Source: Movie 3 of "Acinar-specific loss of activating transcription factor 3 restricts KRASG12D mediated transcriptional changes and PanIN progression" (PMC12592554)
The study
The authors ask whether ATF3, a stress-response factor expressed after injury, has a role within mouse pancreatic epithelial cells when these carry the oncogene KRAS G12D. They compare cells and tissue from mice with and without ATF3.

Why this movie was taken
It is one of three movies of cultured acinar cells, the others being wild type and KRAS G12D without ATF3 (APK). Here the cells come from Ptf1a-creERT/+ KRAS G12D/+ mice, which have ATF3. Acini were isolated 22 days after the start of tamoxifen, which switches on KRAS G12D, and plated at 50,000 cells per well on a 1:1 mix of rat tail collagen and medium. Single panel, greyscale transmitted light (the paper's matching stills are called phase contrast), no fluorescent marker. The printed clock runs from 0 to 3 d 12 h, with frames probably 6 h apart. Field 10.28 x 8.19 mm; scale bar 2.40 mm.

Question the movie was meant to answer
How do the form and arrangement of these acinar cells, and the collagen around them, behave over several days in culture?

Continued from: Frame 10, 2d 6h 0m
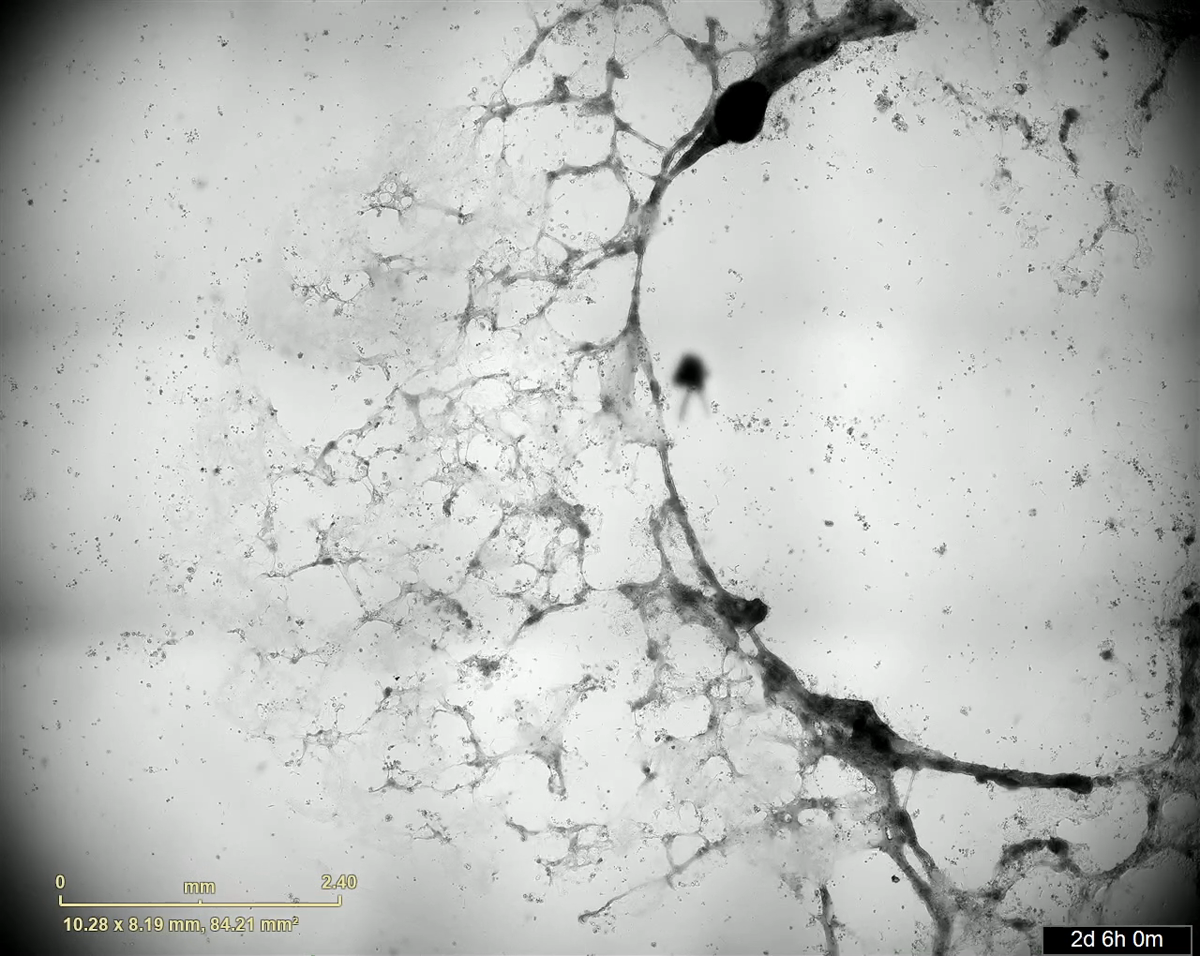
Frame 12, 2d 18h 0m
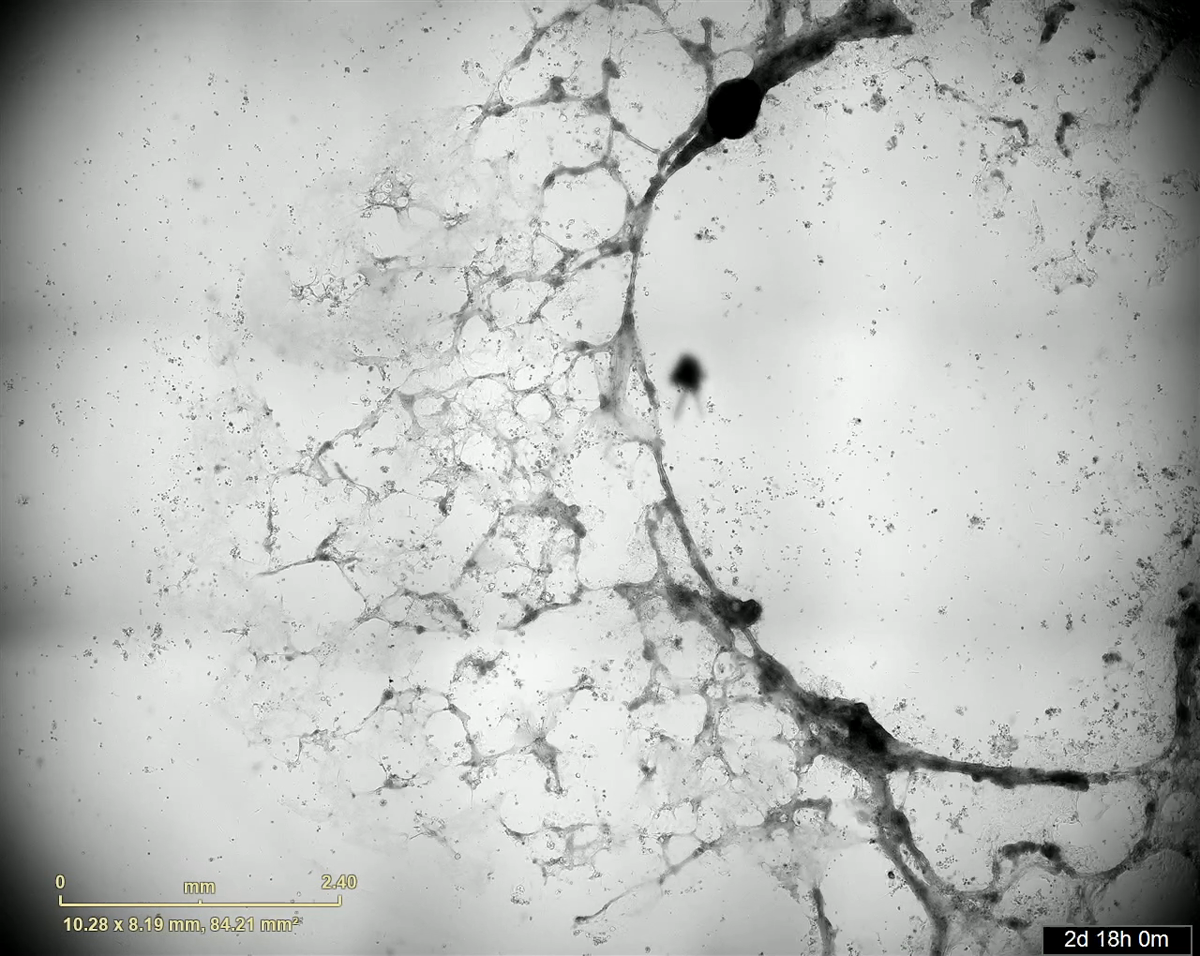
The cells now hold the contracted matrix almost steady while material spreads outward from it. The rim-linking strand and the oval mass shift less than 0.1 mm in 12 h, so tension in the main cables is probably near balance with their anchors.

Around the dense cords farthest along the lower rim, the speckled fringes widen to roughly 0.3 mm, and the textured layer beneath the blunt rod extends to fill the space between rod and neighbouring cluster, ending in a sharp, curved edge. Tiny elongated bodies also become more evident in the gap. This favours cells leaving the cords and spreading on the floor, whether epithelial or co-isolated fibroblasts. Residual collagen and shed debris could also contribute, especially to the round clumps accumulating in the last 6 h.

Local breakage continues, but not of the main supports. In the second 6 h, gel joining a small ring-shaped group of cells to the branch below the lower band thins away and leaves the group as a hook, while the fine strand bracing band to branch holds. The thin sheet clears further around nearly stationary junctions, still consistent with weak traction, digestion or both.

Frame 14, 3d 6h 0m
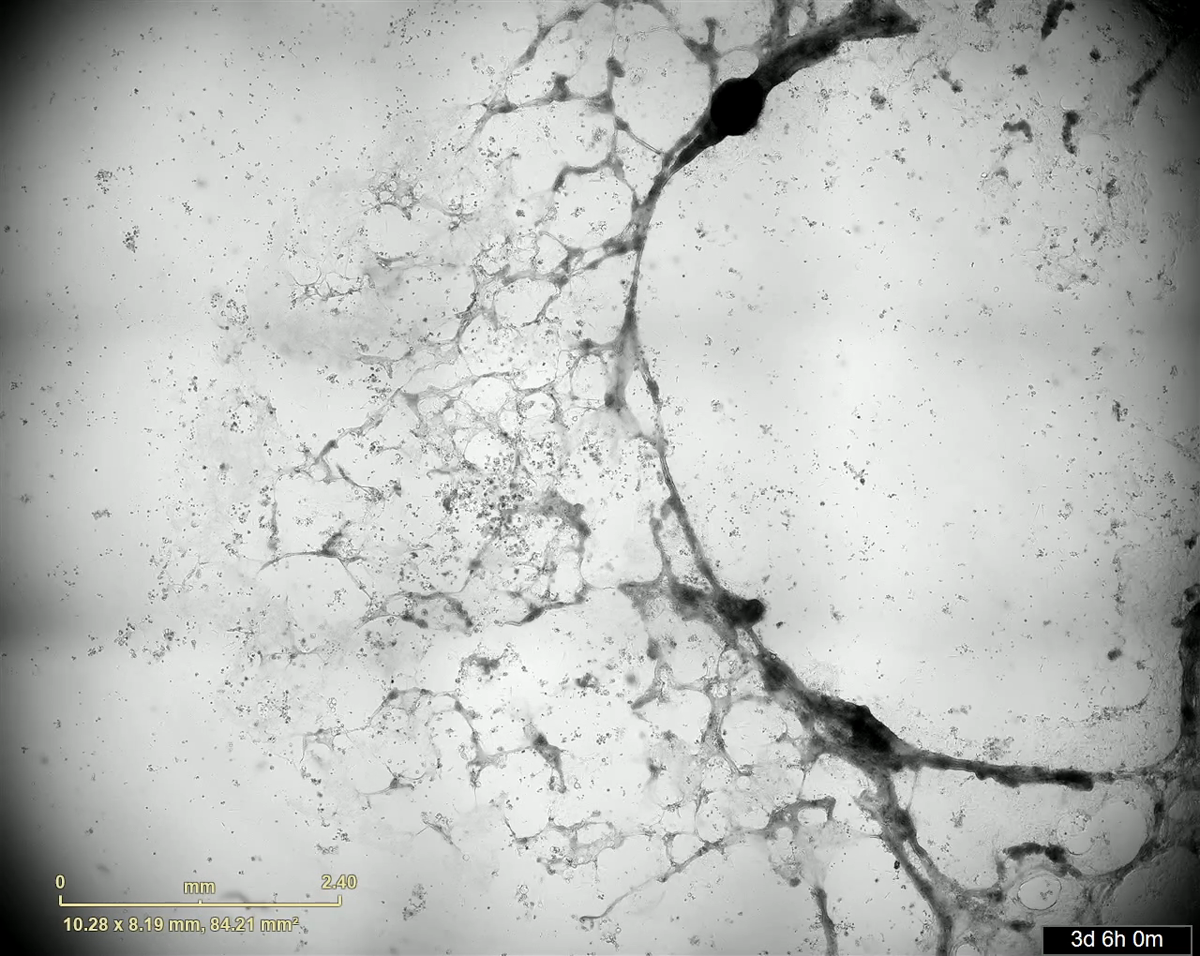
The cells hold the main cables close to mechanical balance while the cell-bearing layer at their bases keeps spreading. The oval mass, the rim-linking strand and the blunt rod move by less than about 0.1 mm in 12 h. Around the dense cords farthest along the lower rim, the fringe becomes a more continuous textured layer with a curved border. This strengthens the case for cells spreading out from the cords, though their identity is unknown and remnant collagen could contribute.

The layer is also starting to carry tension. In the opening beyond the cluster beneath the rod, an irregular clearing in similar material becomes a rounded hole with a sharp, smooth rim within 6 h, and grows from roughly 0.3 to nearly 0.4 mm long by the end. Edges round in this way when the surrounding sheet pulls, probably here by contraction of its border cells.

Round bodies gather over the thin sheet, mainly in the first 6 h, probably shed or dying cells and debris settling into the net. Between its largely stationary junctions, gel keeps thinning, as weak traction or digestion would produce.

The out-of-focus body vanishes within the same first 6 h, so it was at most loosely held; a single disturbance such as a medium change could have both carried it off and redistributed the loose bodies.

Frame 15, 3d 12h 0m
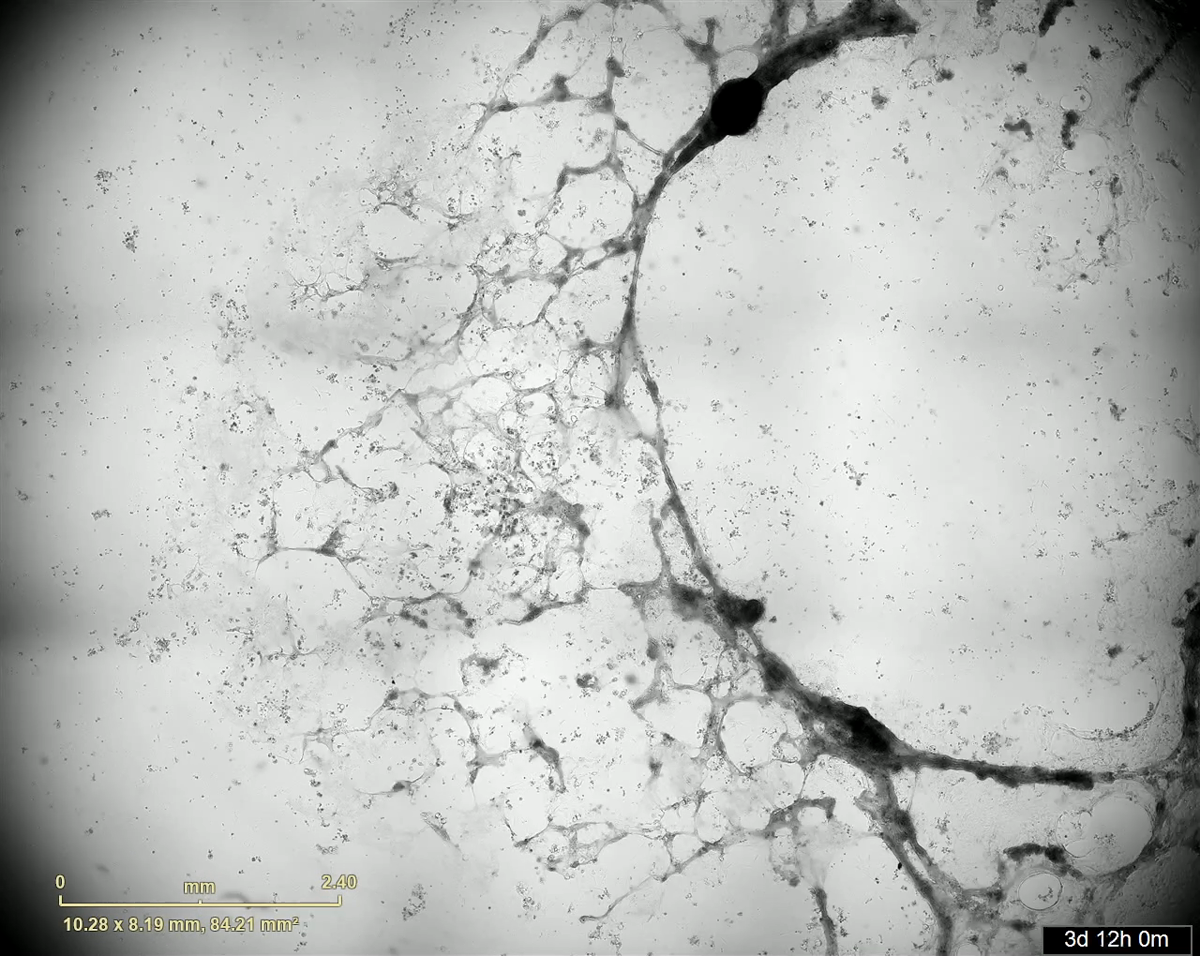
The cells that spread from the cord bases now appear to be pulling on their own layer more widely, while the main cables stay balanced. The oval mass, rim-linking strand and blunt rod barely move. In the corner of the gap, the layer's ragged border becomes a smooth, concave arc edged with fine parallel lines and draws back by roughly 0.1–0.2 mm. Below the rod, openings become rounder and more sharply outlined, with little change in size. Such arcs fit an edge under tension between anchored points, probably from actomyosin along the border cells, although remnant collagen or matrix shed by the cells could carry the load. The tension first suggested by one rounding hole now shapes several edges, so parts of the layer retract after spreading. Farther up the gap, rounded, thin-edged openings beside isolated clumps suggest a similar film there.

In the thin sheet, gel still clears between fixed junctions, and an opening beside the lower band rounds out. The movie ends with a condensed, cabled matrix and opaque aggregates; whether they retain ductal cysts is unresolved, and ATF3's role requires the other cultures.

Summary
Acinar cells carrying KRAS G12D and ATF3 were plated on collagen, and cells and matrix reorganised together. Cells probably pull on fibres through integrins and actomyosin; the gel carries clusters toward one another, aligns into strands and tears where support fails. At 0 h, single cells and small clusters lie scattered on a textured sheet with one gap. By 12 h the gel tongue has collapsed into a dense, cell-filled mass, and ring-like, possibly cystic bodies that can be followed have widened by about a third to a half. By 18 h, openings bordered by cell-bearing strands perforate the thinner sheet. From 1 d 0 h to 1 d 18 h, strands and clusters condense into thick cables. Most ring outlines disappear into them, while on slender strands two rings appear to merge and then flatten. By 2 d 6 h the main cables are nearly stationary, suggesting tension balanced by anchorage, while the opaque mass has rounded. Gel between fixed junctions keeps clearing. From 2 d 0 h a textured, probably cellular layer spreads from the cord bases; a smooth-rimmed hole forms in it by 3 d 0 h, and by 3 d 12 h part of its border has retracted into a smooth arc.

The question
The movie answers the question partly. It shows form and arrangement clearly at tissue scale: dispersed clusters at 0 h, a perforated sheet at 18 h, thick cables by 1 d 18 h, and a largely stable network from 2 d 6 h to 3 d 12 h. Collagen is displaced, condensed and locally lost, although traction and digestion cannot be separated. Ring-like bodies that enlarge over the first 12 h fit early ADM, but lumens and duct identity are unproven. Some later flatten in plain view, a pair stays outlined in the upper cable, and opacity hides the rest. The contracting cells are also unidentified. In the companion wild-type and APK movies the gel tears later and less, but cell density and gel shape differ between these single wells, so the movie cannot show what ATF3 or KRAS G12D contributes.

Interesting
1. Large-scale contraction nearly stops by 2 d 6 h, while gel between fixed junctions keeps clearing until 3 d 12 h. Traction and matrix digestion may therefore be separate processes. The timing is clear; the mechanism is uncertain. Cut a cable by laser and measure recoil, and compare blebbistatin with a metalloproteinase inhibitor, using labelled collagen.

2. The collapsed tongue becomes a smooth oval about 0.5 mm across by 2 d 6 h. Surface tension may be rounding a cohesive tissue, or it may be a compacted collagen plug or hidden cyst. Rounding is clear; composition is unknown. Section it and stain for E-cadherin, keratin 19, amylase, collagen, hypoxia and cleaved caspase-3.

3. The late layer spreads from the cord bases, then forms smooth-edged holes and concave arcs. It could be epithelium that has become migratory, or co-isolated fibroblasts, which might also drive the early contraction. Spreading is fairly certain; identity is not. Trace cells with a Ptf1a-creERT reporter, stain for PDGFRα, and repeat with fibroblasts depleted.

